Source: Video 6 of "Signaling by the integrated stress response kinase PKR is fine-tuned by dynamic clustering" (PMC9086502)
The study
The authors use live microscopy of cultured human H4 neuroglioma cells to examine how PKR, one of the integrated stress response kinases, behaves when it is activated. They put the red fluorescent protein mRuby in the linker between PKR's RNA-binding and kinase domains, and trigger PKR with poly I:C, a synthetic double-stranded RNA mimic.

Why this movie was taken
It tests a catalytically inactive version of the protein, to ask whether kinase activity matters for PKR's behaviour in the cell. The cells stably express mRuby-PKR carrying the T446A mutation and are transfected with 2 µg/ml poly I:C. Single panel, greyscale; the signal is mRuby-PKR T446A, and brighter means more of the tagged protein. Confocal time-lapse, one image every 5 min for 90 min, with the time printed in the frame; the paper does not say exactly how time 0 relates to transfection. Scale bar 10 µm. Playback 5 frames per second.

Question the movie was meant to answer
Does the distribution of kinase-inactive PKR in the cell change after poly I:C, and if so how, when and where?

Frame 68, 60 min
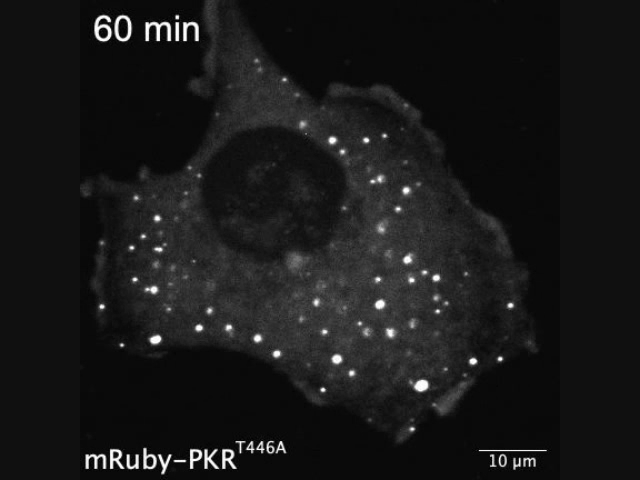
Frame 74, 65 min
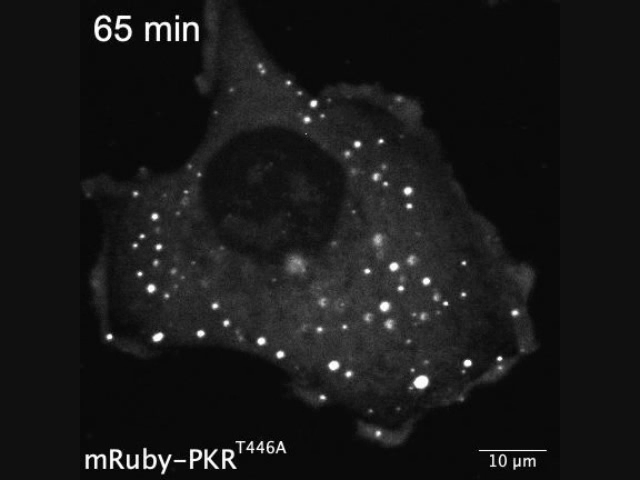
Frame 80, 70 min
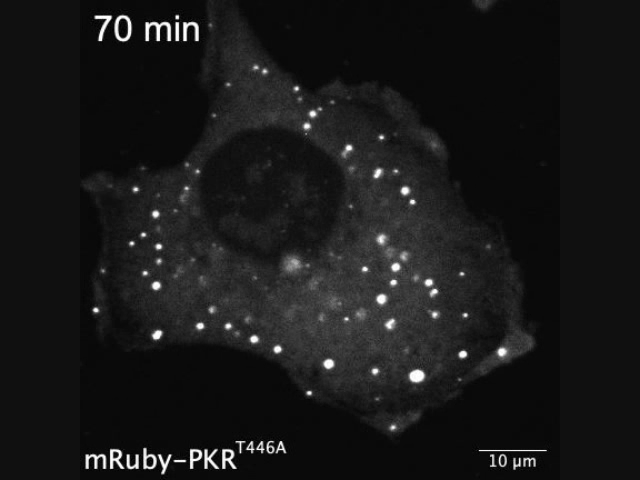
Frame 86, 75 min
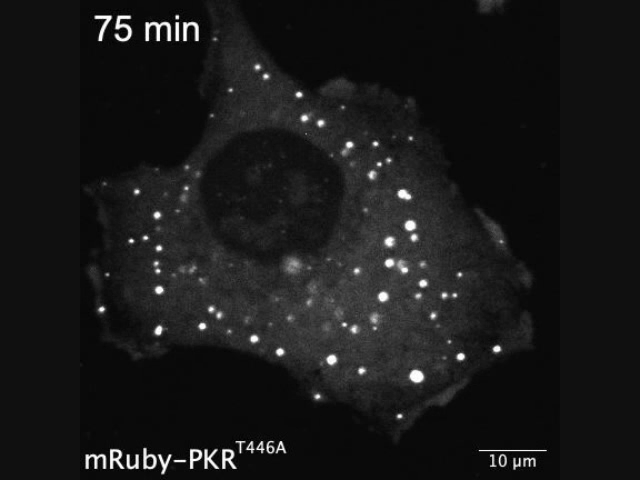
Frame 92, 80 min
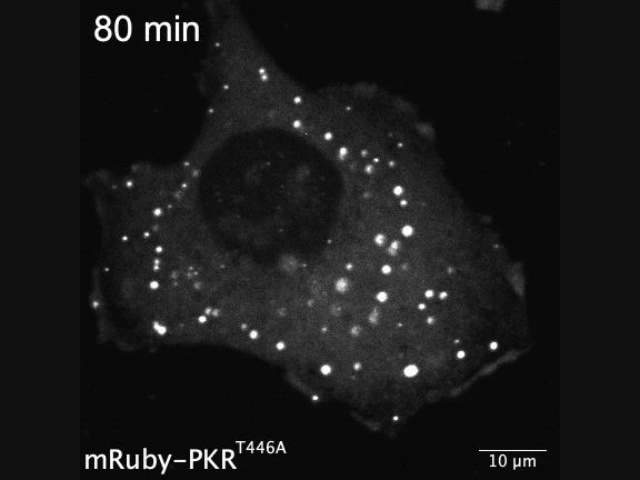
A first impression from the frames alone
Mottled, crescent-like hazy PKR bodies coexist with compact clusters and some seem to convert into them. Seen: from 60 min several bodies of about 1-2 µm look hazy, notched or crescent-shaped beside sharp round clusters. The one appearing below the nucleus at 80 min is probably the brighter cluster nearby at 85 min. Inference: PKR may be coating or loading onto RNA-carrying lipoplexes or damaged endosomes, making a shell or partial coat that later fills in or collapses. This would be a different assembly route from free cytosolic clustering. Defocus can blur a body but does not readily explain notches and crescents, although a group of small unresolved clusters could.

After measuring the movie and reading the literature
Crescent-shaped PKR bodies are probably out-of-focus clusters
In this one cell, 40 of 49 views of hazy, notched PKR bodies have their brighter side facing left in the image, which points to a lopsided blur of out-of-focus clusters more than to PKR shells on vesicles, although the optical cause could not be tested directly.

What could not be tested comes first. The movie has one colour and one plane, with no z-stack, bead image or marker for RNA, lipid or membrane. It can therefore not show directly why a body looks hazy. The one cross-movie test, for a shared instrument direction, was not met: 0 of 3 movies measured matched.

After double-stranded RNA enters the cell, kinase-dead PKR gathers into bright clusters. The first reader saw hazy, notched bodies beside sharp ones and proposed that PKR coats RNA carriers or damaged endosomes and then fills them in.

The odd shapes are real in the pixels, about 1-2 µm across, mainly below and beside the nucleus at 60-85 min. What they share is a direction. In this one cell, 40 of 49 views of isolated broad bodies have their bright side on the left. Grouping repeat views leaves 28 of 33 or 19 of 21 bodies, depending on the linking distance, and 11 of 12 time points. Their shapes match each other far better than after random turning or mirroring, 0.288 against 0.108, with a highest value of 0.166 in 2,000 shuffles. The direction is the same on both sides of the cell and follows the image axes better than the direction from the nucleus.

Half-coated vesicles should not mostly open the same way; a lopsided blur of out-of-focus clusters would. A widefield simulation with coma makes such crescents, and asymmetric blur is described elsewhere. The cause remains inferred: adding a confocal pinhole gave strong asymmetry only for some settings, and small or reversed asymmetry for others. Nine of 49 views point right. Wild-type PKR in Video 7 also has hazy bodies but with a different, weaker direction; Videos 8 and 1 show little alignment. Saturated bodies in this movie have a weak direction of their own. Haze is scarcer near the margin (10 hazy to 53 saturated, against 31 to 54 below the nucleus), but the trend with depth is modest.

Conversion rests on one candidate. From 80 to 85 min it brightens and its width does not fall (1.63 to 1.70 µm), and the later signal is clipped. That fits growth or a different body, and is not clean refocusing.

The paper's text passages and the figures opened do not discuss these shapes. Fixed-cell panels show clusters apart from endosome and lysosome markers. The nearest study shows PKR joining RNA foci, without crescents in the passages read. I put defocus with lopsided blur at about 75%, grouped small clusters at 15%, and a PKR coat at about 5%.

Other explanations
1. Partial PKR shell or coat on lipoplexes or damaged endosomes (about 5%). For: Lipofectamine 2000 delivery, hollow-looking bodies. Against: 40 of 49 views share an image direction, whereas independent vesicles should be random. Fixed-cell example panels show clusters apart from LAMP1, EEA1 and LC3, but for wild-type PKR and without galectin or lipid labels. Untested here.
2. Groups of small unresolved clusters (about 15% as the main cause; likely for some). For: (390,325) at 70 min and (375,317) at 80 min look double; merging and splitting are published. Against: random pairs have no preferred direction.
3. Motion during exposure or a uniform left-right cell polarity (about 5%). Against motion: sharp clusters in the same frames look round. Polarity about the nucleus is disfavoured because the direction does not flip across it, but one cell cannot exclude a uniform polarity.
4. Noise or compression as sole cause: unlikely, because the shape recurs at many positions with smooth profiles.

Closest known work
Nearest: PMC9388085 (opened, keyword passages). Same: PKR foci after poly(I:C) contain dsRNA, and live imaging shows mApple-PKR joining fluorescent poly(I:C) foci. Different: A549 cells; no crescent or shell-to-compact change in the passages read. PMC7919057 (opened, keyword passages): microscope blur is asymmetric and depth-variant, modelled with x- and y-coma; no PKR. PMC12217163 (not opened, title and opening only): galectin-marked endosomes in lipid-nanoparticle RNA delivery. Left as new: nothing biological that this movie can establish.

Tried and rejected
First orientation measure (hot spot against outline) was weaker (R=0.37) and gave saturated bodies a direction of their own; replaced by outline-centred shape correlation with a rotation/mirror null. The call-14 threshold was chosen after seeing crescents; a check repeats with other thresholds. Rayleigh p-values over views are nominal because bodies recur, so a check groups repeat views. A check returned no output and was rerun lighter. V8 looked ring-like in a brightened colour display but solid in the red channel. The widefield coma simulation was repeated with a pinhole and was only partly supportive. Tracking hazy bodies across 5-min gaps was too ambiguous to count conversions.

